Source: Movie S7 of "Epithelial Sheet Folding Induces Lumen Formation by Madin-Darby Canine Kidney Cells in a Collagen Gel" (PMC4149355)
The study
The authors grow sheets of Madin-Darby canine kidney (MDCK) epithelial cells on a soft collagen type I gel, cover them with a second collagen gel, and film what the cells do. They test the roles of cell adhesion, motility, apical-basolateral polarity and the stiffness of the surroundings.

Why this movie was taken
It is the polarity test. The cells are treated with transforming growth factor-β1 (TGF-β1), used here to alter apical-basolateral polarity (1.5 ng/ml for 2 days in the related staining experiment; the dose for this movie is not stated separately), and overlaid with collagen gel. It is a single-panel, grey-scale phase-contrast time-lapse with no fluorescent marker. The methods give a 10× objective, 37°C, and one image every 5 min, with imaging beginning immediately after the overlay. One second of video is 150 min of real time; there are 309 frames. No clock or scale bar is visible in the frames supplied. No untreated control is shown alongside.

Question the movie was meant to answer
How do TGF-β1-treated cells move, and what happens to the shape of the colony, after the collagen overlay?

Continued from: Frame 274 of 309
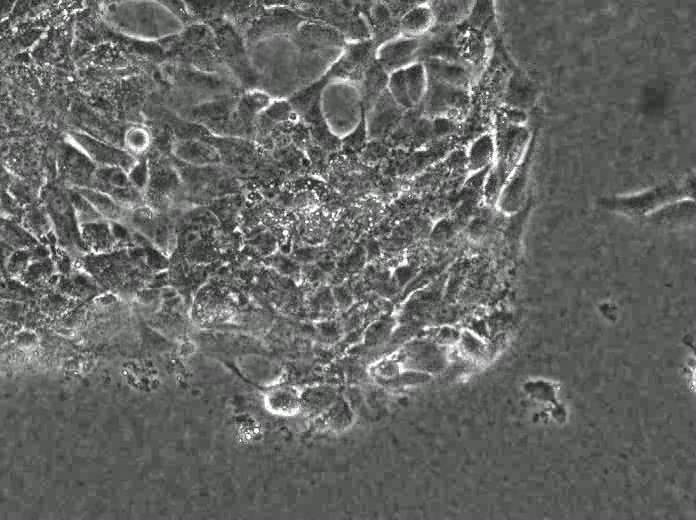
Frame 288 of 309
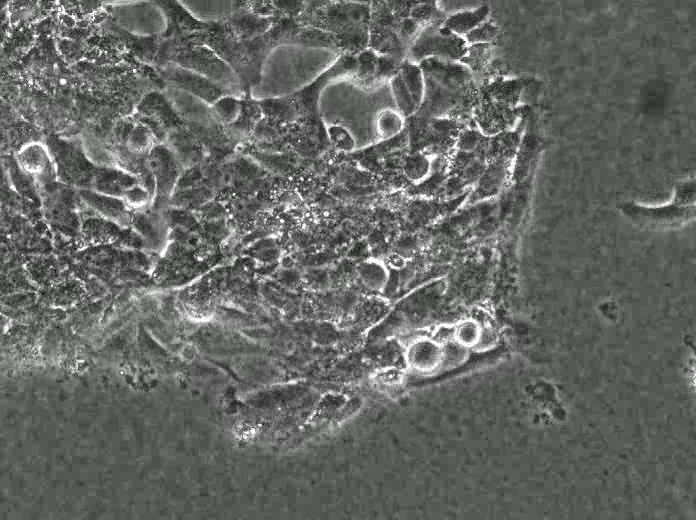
The TGF-β1-treated cells redistribute tension again over these 70 minutes, still without a shared fold. The round cell at the lowest rim flattens by frame 279 and its neighbours spread into a broad lobe, while the edge toward the outer corner tightens into a straight band, as expected if actomyosin pulls between two footholds. Just behind that band, one smooth round body forms by frame 284, and a second, larger one appears within a single five-minute step at frame 288. Their separate appearance argues against a dividing pair; abrupt rounding or large blebs fit better.

The inner gaps diverge. The larger one narrows to a crisp leaf shape, so it remains an open space under uneven traction. Its neighbour roughly doubles in width, with a small body at its lower tip from about frame 276 and a round one at its side by frame 288. Bordering cells probably retracted or rounded up, but swelling with fluid is now harder to dismiss; the daughter pair beside it is squeezed narrower.

Deeper inside, the long-rounded cell loses its bright rim without splitting, which weakens mitosis as the explanation.

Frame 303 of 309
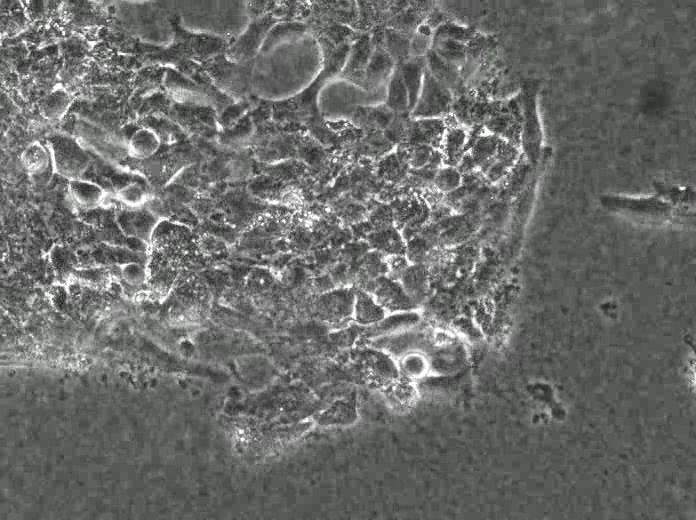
The TGF-β1-treated cells keep trading rounded for spread states over these 75 minutes, still without a shared fold. Beside the smaller inner gap, the round cell flattens into the opening by about frame 295 and the body at its lower tip disappears by about frame 301, leaving a shrunken bean-shaped space. That favours border cells rounding and respreading over the fluid swelling I had considered. The larger gap rounds from leaf to near-circle with a crisp rim, probably as traction at its tip relaxes, although fluid pressure could do the same.

Behind the upper outer margin, flat cells sharpen into a bright-edged mosaic from about frame 293, and a spindle-shaped cell lines the edge by frame 301. Nearer the lower corner, the taut band gives way and the corner pulls in. One round body there shrinks away, as a retracting bleb might, while the other persists.

The separate outside cell straightens and advances its tip slightly toward the colony, so its motility continues.

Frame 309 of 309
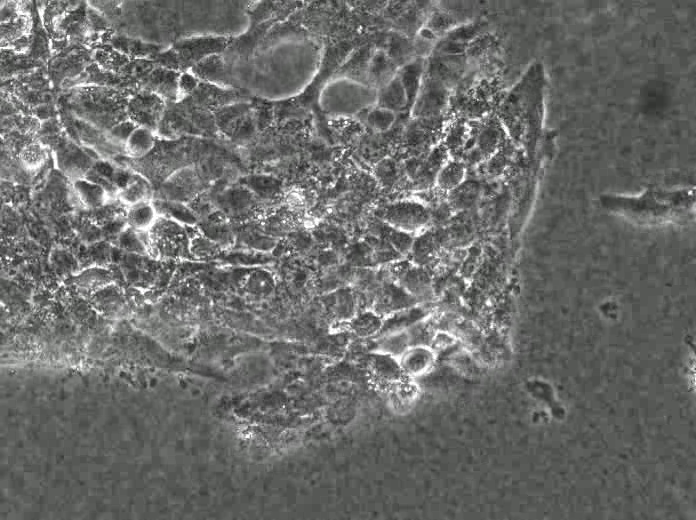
The TGF-β1-treated cells end the movie as they have behaved throughout, rounding, spreading and pulling singly. Within about ten minutes, a cell between the bright compact cells and the coarsely granular cell becomes a bright-rimmed ball and stays round. The granular cell's straight wall gives way as strands converge on the ball, probably through cortical contraction; mitotic entry is possible, but no split is seen. Another cell higher up rounds by frame 306 and loses that shape by frame 309.

At the upper outer margin, the spindle-shaped cell broadens into a pointed lamella, while bright-edged cells in the lower lobe flatten. The smaller gap loses its side arm and becomes oval as a round cell appears beside it, again fitting border-cell movement.

After almost 26 hours, the colony remains a broad sheet with no visible coordinated fold. That fits weakened collective organisation after TGF-β1, but without staining or a control here, the movie cannot attribute it to lost polarity alone.

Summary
These TGF-β1-treated MDCK cells adhere to collagen below, now have collagen above, and appear to pull on one another, probably through actomyosin. Adhesions, junctions and contraction are inferred from shape. The sheet starts broad, flat and thinly spread (frame 1). Within about two hours its edge draws into arcs and an outlying chain breaks; by about 3 h a branched marginal cell has torn free of its foothold and retracted. The colony area in view falls by about a tenth, nearly all in the first 8 h, then stays level while edges alternately protrude and withdraw. From then on, cells round, respread and exchange places mostly singly, and the layer gradually turns from thin cells with clear nuclei into a crowded, bright-edged, granular one, although the empty gel looks no sharper. The cells have probably become more compact or taller.

Some cells probably die, leaving granular remnants. Others divide, outside the colony at about 7.6 h (frames 91–93) and most clearly inside at about 21 h (frames 249–256). Inner gaps change shape without lasting closure: the one beside the outer margin loses about four-fifths of its area between 8 and 14 h (frames 98–169), and its larger neighbour narrows by about 20 h (frame 240) but reopens within 1.5 h (frames 246–256). Throughout, local rearrangement does not build into a visible coordinated fold.

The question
Partly answered. After overlay, the treated cells move mainly as individuals: one threads between neighbours (frames 98–120), and others repeatedly round and respread (frames 155–184, 256–274). The colony edge fluctuates and retracts locally (frames 28–64, 133–155), but the colony remains a broad sheet with no visible coordinated folding (compare frames 1, 93, 169, 240 and 309).

The study's untreated overlay movie (Movie S1) looks very different. There, a bright line appears just inside the margin by about 3 h, sweeps inward all round and closes at about 18 h; no such line crosses this field in almost 26 h. Local cell motion does not separate the two as clearly: in both, neighbours move alike only over about two cell widths. What the treated sheet lacks is the organised inward movement of the rim.

This fits altered polarity impairing collective reshaping. However, phase contrast shows neither polarity nor height, the field covers only part of the colony, and the treated sheet is already flatter than the untreated one at the start. TGF-β1 lowers E-cadherin and raises α-smooth-muscle actin in MDCK cells (PMC11442594), so it could also act through junctions, motility, contractility or survival, and the cause remains unresolved.

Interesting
1. Smooth-rimmed inner gaps shrink, distort and reopen (frames 93, 169, 240, 256, 288, 309). They may be holes under shifting traction or fluid-filled spaces; traction explains the angular shapes and one opens as the other narrows, but the late widening keeps fluid plausible. Confidence is high that they are dynamic, low about contents. Confocal imaging with a membrane dye and fluid tracer, plus myosin and ion-transport inhibitors, would separate these.

2. Many cells round and respread without a visible split, some rounding within a single five-minute step (frames 264–265), while a few divide (frames 249–256). Unstable adhesion or pulsed contraction could explain the former. Confidence is high for reversible rounding, low for mechanism. Histone and myosin reporters, with an adhesion marker, would distinguish mitosis from contraction.

3. The separate outside cell stays elongated with its tip toward the colony, yet after about frame 184 that tip makes no lasting advance (frames 184, 240, 309). It may sense aligned collagen or soluble cues while the overlay restrains it. Confidence is low from one cell. Many isolated cells could be tracked alongside collagen imaging, with and without overlay.

